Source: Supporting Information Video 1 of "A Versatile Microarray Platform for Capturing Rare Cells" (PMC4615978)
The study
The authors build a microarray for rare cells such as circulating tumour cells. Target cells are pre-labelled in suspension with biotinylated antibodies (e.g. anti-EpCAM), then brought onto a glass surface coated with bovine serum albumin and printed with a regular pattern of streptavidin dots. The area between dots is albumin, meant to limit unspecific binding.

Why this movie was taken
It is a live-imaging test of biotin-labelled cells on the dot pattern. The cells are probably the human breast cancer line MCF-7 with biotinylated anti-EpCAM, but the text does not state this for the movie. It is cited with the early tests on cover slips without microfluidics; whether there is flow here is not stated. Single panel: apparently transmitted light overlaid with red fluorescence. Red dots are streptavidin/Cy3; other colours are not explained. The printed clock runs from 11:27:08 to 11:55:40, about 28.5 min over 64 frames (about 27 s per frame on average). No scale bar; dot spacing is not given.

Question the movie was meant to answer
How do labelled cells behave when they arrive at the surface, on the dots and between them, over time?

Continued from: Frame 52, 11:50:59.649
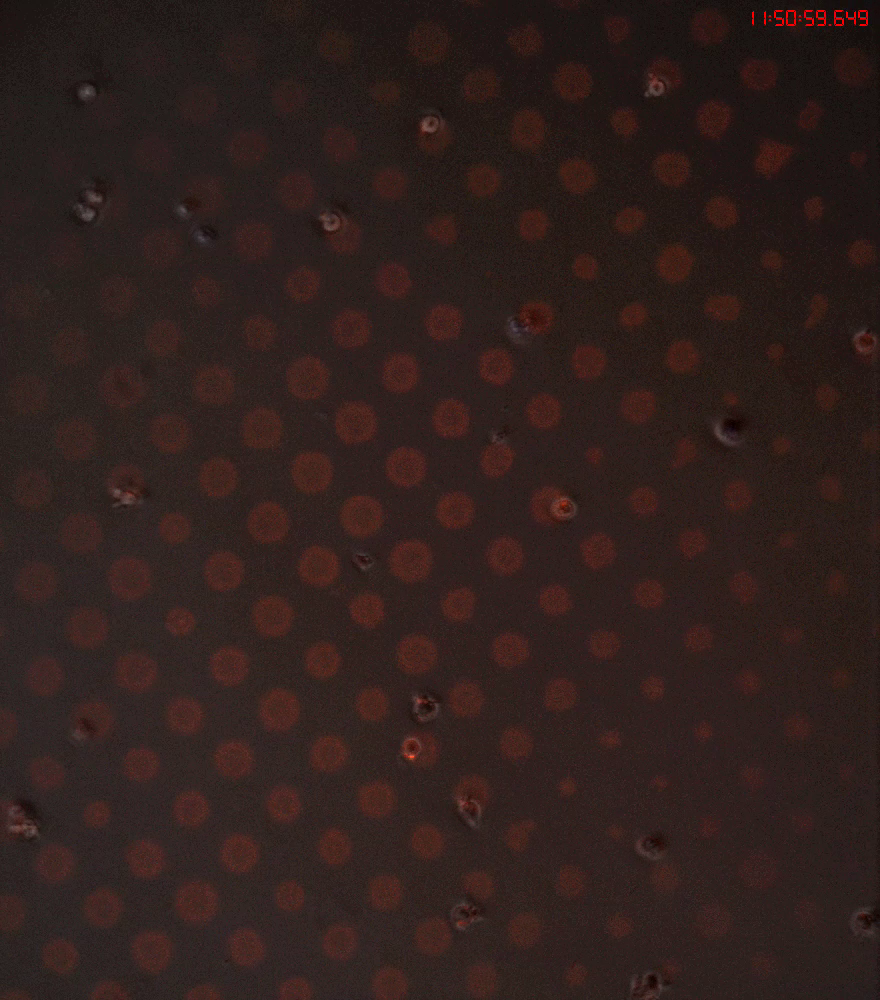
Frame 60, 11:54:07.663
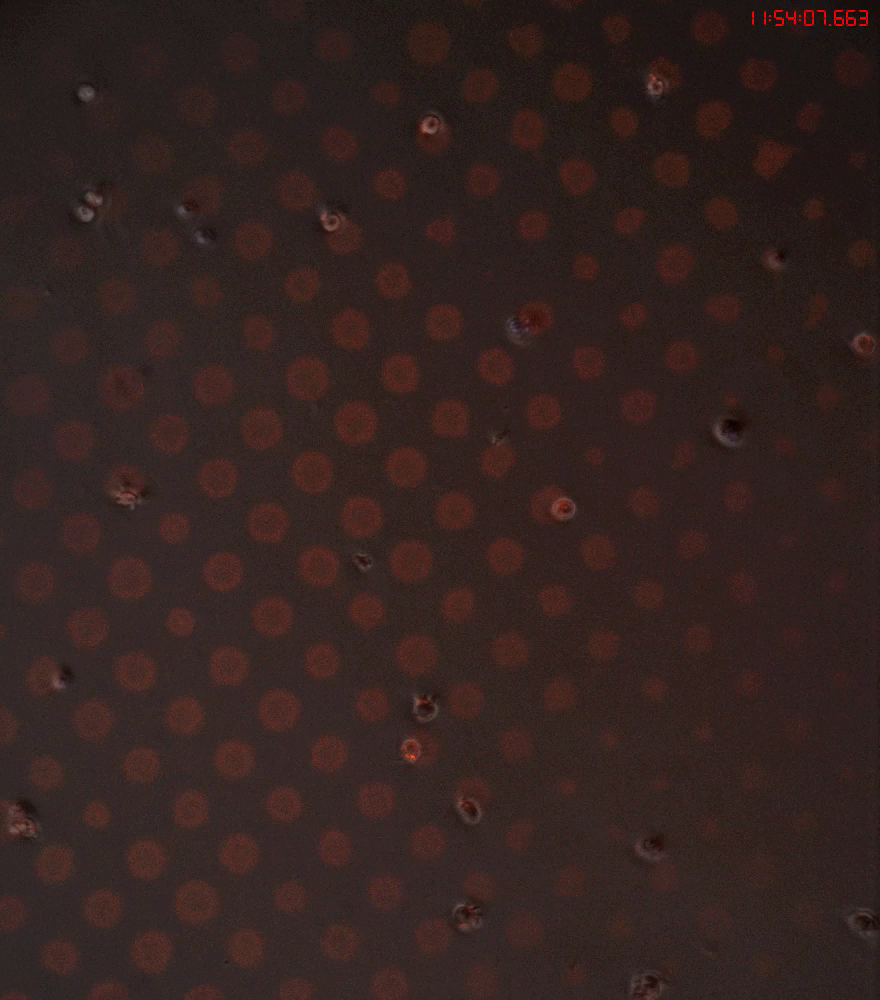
Two late arrivals now show that capture depends on a cell coming close enough to streptavidin, not merely appearing over a dot. The blurred body that overlapped a lower-left rim was not bound: within 24 seconds what is probably the same cell was beside the next dot, sharper and slower. It crept onto that rim in the following 24 seconds and has held for more than two minutes. Sinking would have brought its membrane within reach of biotin–streptavidin bonding.

In the upper part of the array a second cell came down and overlapped the edge of a small, irregular dot without stopping there. It then crept over albumin for roughly a dot spacing in the same general direction as the first, which again suggests flow. It came to rest on another small dot, so even a small patch can probably stop a slow cell, though not every brush with one does. It has held for about 47 seconds.

The other cells kept their places. The rim cell drawn out to a point looks oval again, so that shape was probably pivoting, brief deformation or focus, not spreading.

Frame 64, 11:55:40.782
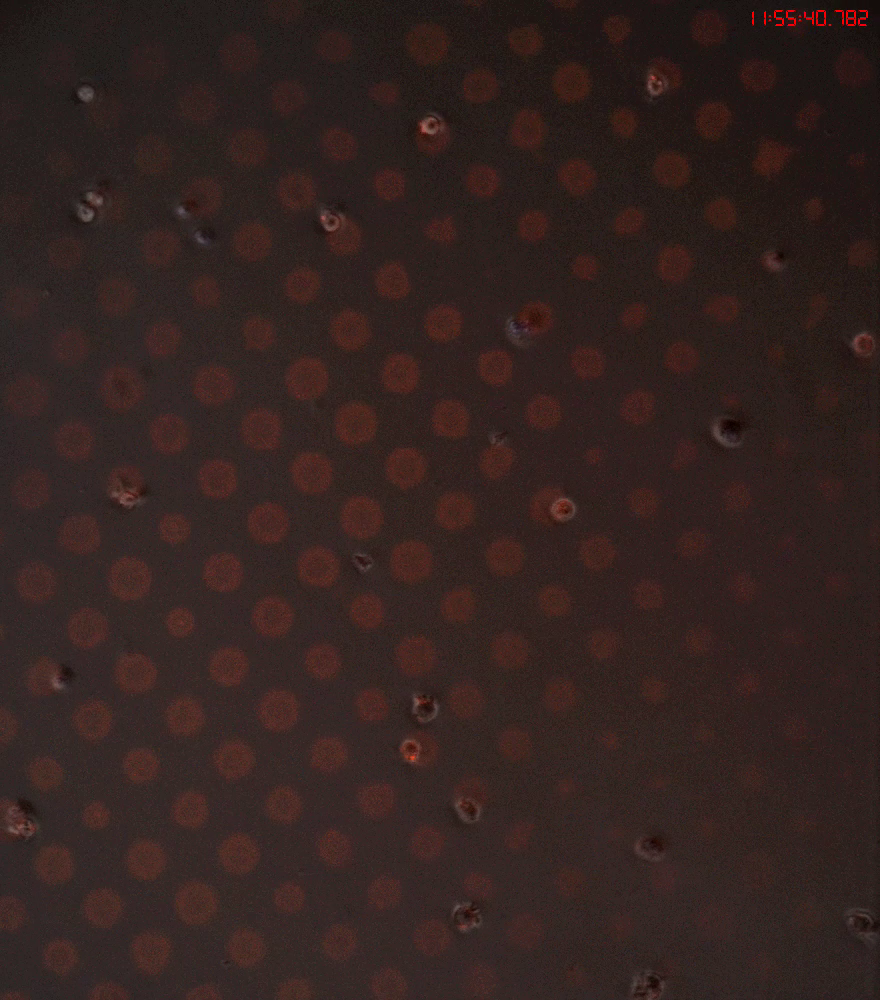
The surface has reached a quiet state in which cells on streptavidin and cells on albumin all stay put. Over these 93 seconds I see no new arrival, departure or slide. The last two arrivals kept their places, so the one on the small upper dot has now held for more than two minutes. This strengthens the case that a small patch can stop a slow cell, probably through a few biotin–streptavidin bonds.

More bodies now touch dots than lie clear of them. That count alone does not prove selectivity, because a cell placed at random would touch a dot roughly 60% of the time. A stricter count favours the dots: about 12 of 20 bodies have their centres over one, though dots cover only about a fifth of the surface. Cells that slid over albumin and stopped at dots support this. Cells still parked on albumin show either some nonspecific sticking or too little flow to move them; a stronger rinse would tell which. In another test, rinsing removed nearly all untagged heart-muscle-line cells from albumin, while over 80% of biotinylated ones stayed on streptavidin [PMC8280672].

The cells remain rounded, as expected for passive tethering by surface antibody rather than active, integrin-driven spreading.

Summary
The surface is meant to hold cells by a molecular tag: biotinylated antibody on the membrane should bind streptavidin in the dots, while albumin offers no partner. At 11:27:08 nearly every dot was vacant. From about 11:28 to 11:40, cells sank out of drifting liquid, slowed near the glass, and settled on dots or albumin. Some then crept along the surface. One hung blurred over an upper dot at 11:30:18, came down on albumin within 24 seconds, and crept to the next dot by about 11:35:20. After 11:40 arrivals were rare. Seated cells pivoted or slid around rims, and several edged inward over their dots. A late pair of arrivals, seen between about 11:51 and 11:54, crept to dots and stopped. By 11:55:40 all were still. Cells probably stopped through a few early biotin–streptavidin bonds that later multiplied, though the bonds themselves are invisible here. Cells on albumin often stayed as well, and none clearly spread.

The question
Partly answered. Suspended bodies do not steer toward dots: they drift over them, and arrest needs close contact. Cells creeping on albumin repeatedly stopped at dots (11:33:24, 11:36:33, about 11:42, 11:54:07), and once settled there none was seen to leave through 11:55:40. Contact does not always arrest: one late cell overlapped a small irregular dot at about 11:51:50 and moved on to the next. At the end about 12 of 20 bodies had their centres over dots, which cover only about a fifth of the surface. Albumin is not fully non-retaining: one cell stayed between dots from 11:39:49 to the end, and another from about 11:45. Without a rinse, untagged cells or known flow, the movie cannot firmly separate specific binding from nonspecific sticking and weak force. Identity as MCF-7 also remains unproven.

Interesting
First, several cells that stopped at rims later moved further onto their dots. The ring-shaped cell's centre moved inward by about a quarter of a dot spacing over the movie; others moved less, from different sides and at least one against the common drift. Bodies clear on albumin hardly shifted. New bonds forming only on the streptavidin side could pull the contact inward. Multivalent vesicles without any motor drift toward denser ligand, more slowly when bonds are stronger [PMC12080341], so near-permanent biotin bonds may favour a contact that zips forward. I am fairly sure of the movement, less of its cause. Fixed cells, and dots with graded streptavidin, would test it.

Second, Cy3-channel signal inside some settled cells exceeds that of the dots. In the brightest rim cell it rose within a minute or so of landing, before any sharp focus change, and reached about three times dot brightness. Suspended bodies passing over dots showed little more than the dot's own signal, so a simple lens effect may not suffice. Yet one cell between dots also gained signal, while two others stayed dark. Streptavidin transfer, autofluorescence and lensing remain possible; confidence in transfer is low. Confocal sections, unlabelled dots and chilled cells would test it.

Third, a small body crept in a nearly straight line past a cell parked on albumin (11:39:49 to about 11:42) and stopped at a dot rim. It did not stay with its neighbour, so streptavidin may hold better than cell–cell contact here; I am moderately sure. Comparing many such passes, with and without biotin, would test this.

